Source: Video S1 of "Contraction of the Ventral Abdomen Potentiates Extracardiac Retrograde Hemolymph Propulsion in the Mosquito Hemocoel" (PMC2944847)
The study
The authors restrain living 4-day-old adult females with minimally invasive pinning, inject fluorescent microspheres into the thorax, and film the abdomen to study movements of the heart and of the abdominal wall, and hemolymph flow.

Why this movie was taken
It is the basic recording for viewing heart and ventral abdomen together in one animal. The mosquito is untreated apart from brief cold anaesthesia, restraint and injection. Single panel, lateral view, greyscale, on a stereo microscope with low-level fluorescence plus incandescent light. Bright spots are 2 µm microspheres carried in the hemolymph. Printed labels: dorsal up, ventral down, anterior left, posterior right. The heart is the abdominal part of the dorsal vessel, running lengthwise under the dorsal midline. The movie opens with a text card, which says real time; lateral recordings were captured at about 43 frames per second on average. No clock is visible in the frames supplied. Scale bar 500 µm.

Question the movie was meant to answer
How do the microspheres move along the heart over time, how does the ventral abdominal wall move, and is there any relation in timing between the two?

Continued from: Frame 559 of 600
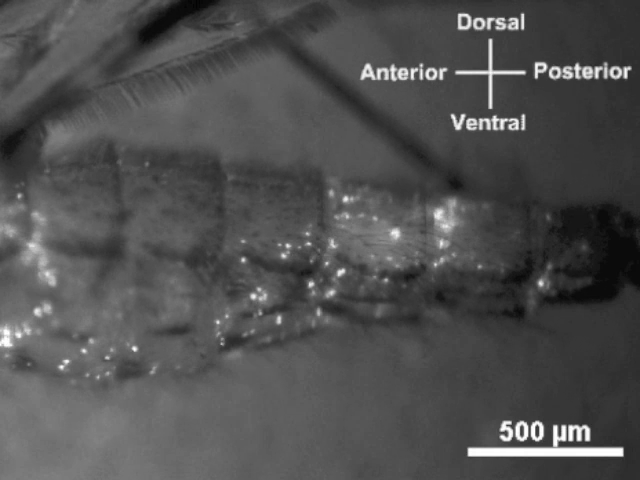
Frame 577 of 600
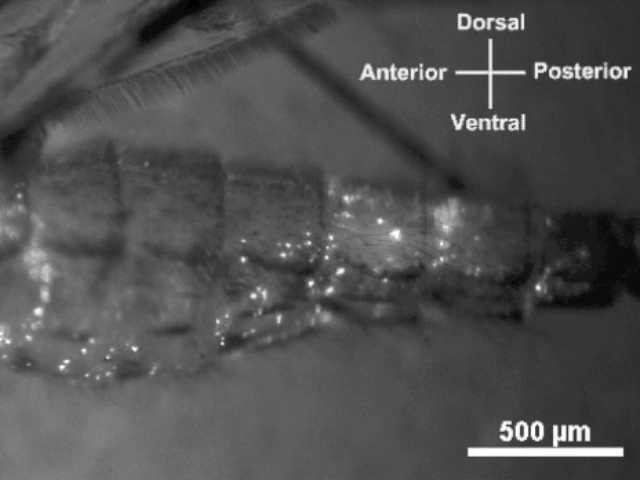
The abdominal wall is stroking again while the heart pumps headward. The rear of the abdomen dips by about 25 µm to a peak near frame 562, recovers by 569 and dips again to a peak at 577, the same spacing as in earlier bouts. At both peaks the ventral side shortens by about 10–13 µm, the strongest shortening so far, which points to contraction of ventral body-wall muscle. The posterior patch turns diffuse with the dip, probably because tissue there shifts in depth.

Faint packets pass under the dorsal midline from the third visible segment to the foremost near 561–564 and 570–574, so the heart beats headward even though few spheres mark it.

In the anterior flank, hemolymph moves on in a surge between the two strokes. The sphere clusters creep during the first dip; then, as the wall relaxes, the bright front group clears forward out of view by about 574. The spheres behind follow along the same curved path, trailing from the segment boundary, where new ones gather. The timing fits a wall pump that lets fluid advance as it relaxes, although gut displaced by the stroke could also move it. The ventral-margin spheres barely shift, so the margin is not carrying the clumps.

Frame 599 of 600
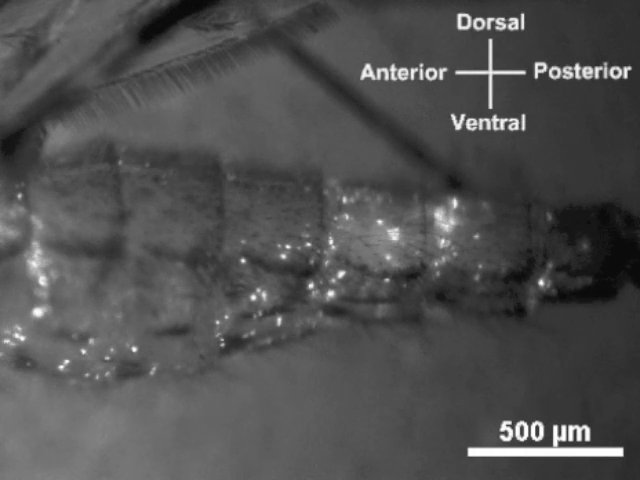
The heart is still beating headward at the end. A packet passes from the third visible segment to the foremost near frames 578–582. The next beat is weak: two spheres in the second segment creep slowly forward at 591–596 instead of streaking, and then a packet near 597–598 sweeps forward again. Single slow spheres moving headward make the direction clear even without a full packet.

The abdominal wall continues stroking. The rear of the abdomen recovers from its dip at 577, then dips by about 25 µm to a peak near 592 and recovers again by 599, with the ventral side shortening by about 7 µm. The anterior bulge stays put, so the stroke again flexes the rear rather than drawing in the bulge.

In the anterior flank, hemolymph carries spheres forward quickly as the wall relaxes from the first stroke, slows close to the second peak, and moves on afterward at the front, while one lower clump lags and spheres from above pack in behind it. Flow through the open cavity therefore advances in steps with the wall strokes rather than with each heartbeat, though some spheres are probably held back by tissue on the way.

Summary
The mosquito runs two pumps in one open circulation. The heart, under the dorsal midline, drives hemolymph in pulses and periodically reverses; the abdominal wall strokes in bouts. The title card hides the animal until frame 151, and times are frame numbers because no clock is shown. Spheres injected into the thorax have already spread along the abdomen. The heart pumps headward at 151–198, tailward at 211–261, headward at about 281–415, tailward at about 430–507 and headward from about 520 to the end, with quiet gaps of roughly 12–18 frames around most reversals. Headward beats come about every 8 frames and tailward ones about every 10. The wall strokes 14 times: each stroke dips the rear of the abdomen ventrally by 20–30 µm and shortens the ventral side by about 5–13 µm, while the pin shaft stays still and the anterior bulge keeps its outline. Spheres in the anterior flank move ventrally and forward by about 30–40 µm per 10 frames during stroke bouts and stand almost still while the heart runs tailward.

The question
The microspheres cross the three anterior visible segments in about 3 frames per beat, from rear to front in headward runs and from front to rear in tailward runs. Such alternation is established for this species [PMC6121077]. The complete headward run here has about 17 beats and the tailward runs about 6–8, close to the roughly 16 and 8 implied by published period lengths and rates [PMC3713048].

The ventral wall moves in bouts of curling strokes about 15–18 frames apart (peaks near 156, 172, 190 and 208; 324, 340, 355, 369, 384, 399 and 415; 562, 577 and 592). The anterior and ventral parts move about one frame before the tip, which fits a wave running tailward but could also be mechanical lag.

The two are related by period rather than beat by beat. Strokes occur during headward pumping, not during the tailward beats. Both times its start was filmed, the wall began only after about five headward beats, and both completed bouts ended at the heart's reversal, the last strokes (208, 415) coming after or with the last headward packets. Within a bout there is roughly one stroke per two beats, with no fixed phase that these 14 strokes could show. Companion recordings from the same study carry printed labels with the same three states: heart headward with abdomen contracting tailward, heart headward with abdomen at rest, and heart tailward with abdomen at rest. One animal and two complete cycles cannot show what causes the link.

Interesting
1. Flow in the anterior flank follows the stroke bouts (151–210, 312–420, 545–600) and stops within about 5 frames of the last stroke. Within a bout it advances between strokes and stalls at each peak. I am confident of the association, less of the cause, because flow resumes about 5–10 frames before the first visible stroke. Abdominal pumping is thought to move hemolymph in other insects, and the gut may block or gate its path [PMC6465363]. Imaging gut and body-wall muscle together, and silencing each in turn, would separate them.

2. The wall starts some five beats after the heart turns headward and stops as it reverses. A shared neural command, or pressure sensed in the abdomen, could set this order; both are guesses. Recording abdominal motor nerves with the heart, and testing whether strokes persist when the heart is stopped, would distinguish them.

3. Some spheres stay put beside fast flow: two dorsal points remain to the end, and one sphere lodges in the second segment during a tailward packet (241) and leaves with a headward one (313). The points lie near the front of a segment, where ostia open and hemocytes gather [PMC6121077]; that these hold the spheres is a guess. Labelled hemocytes and heart muscle, imaged across reversals, would test it.

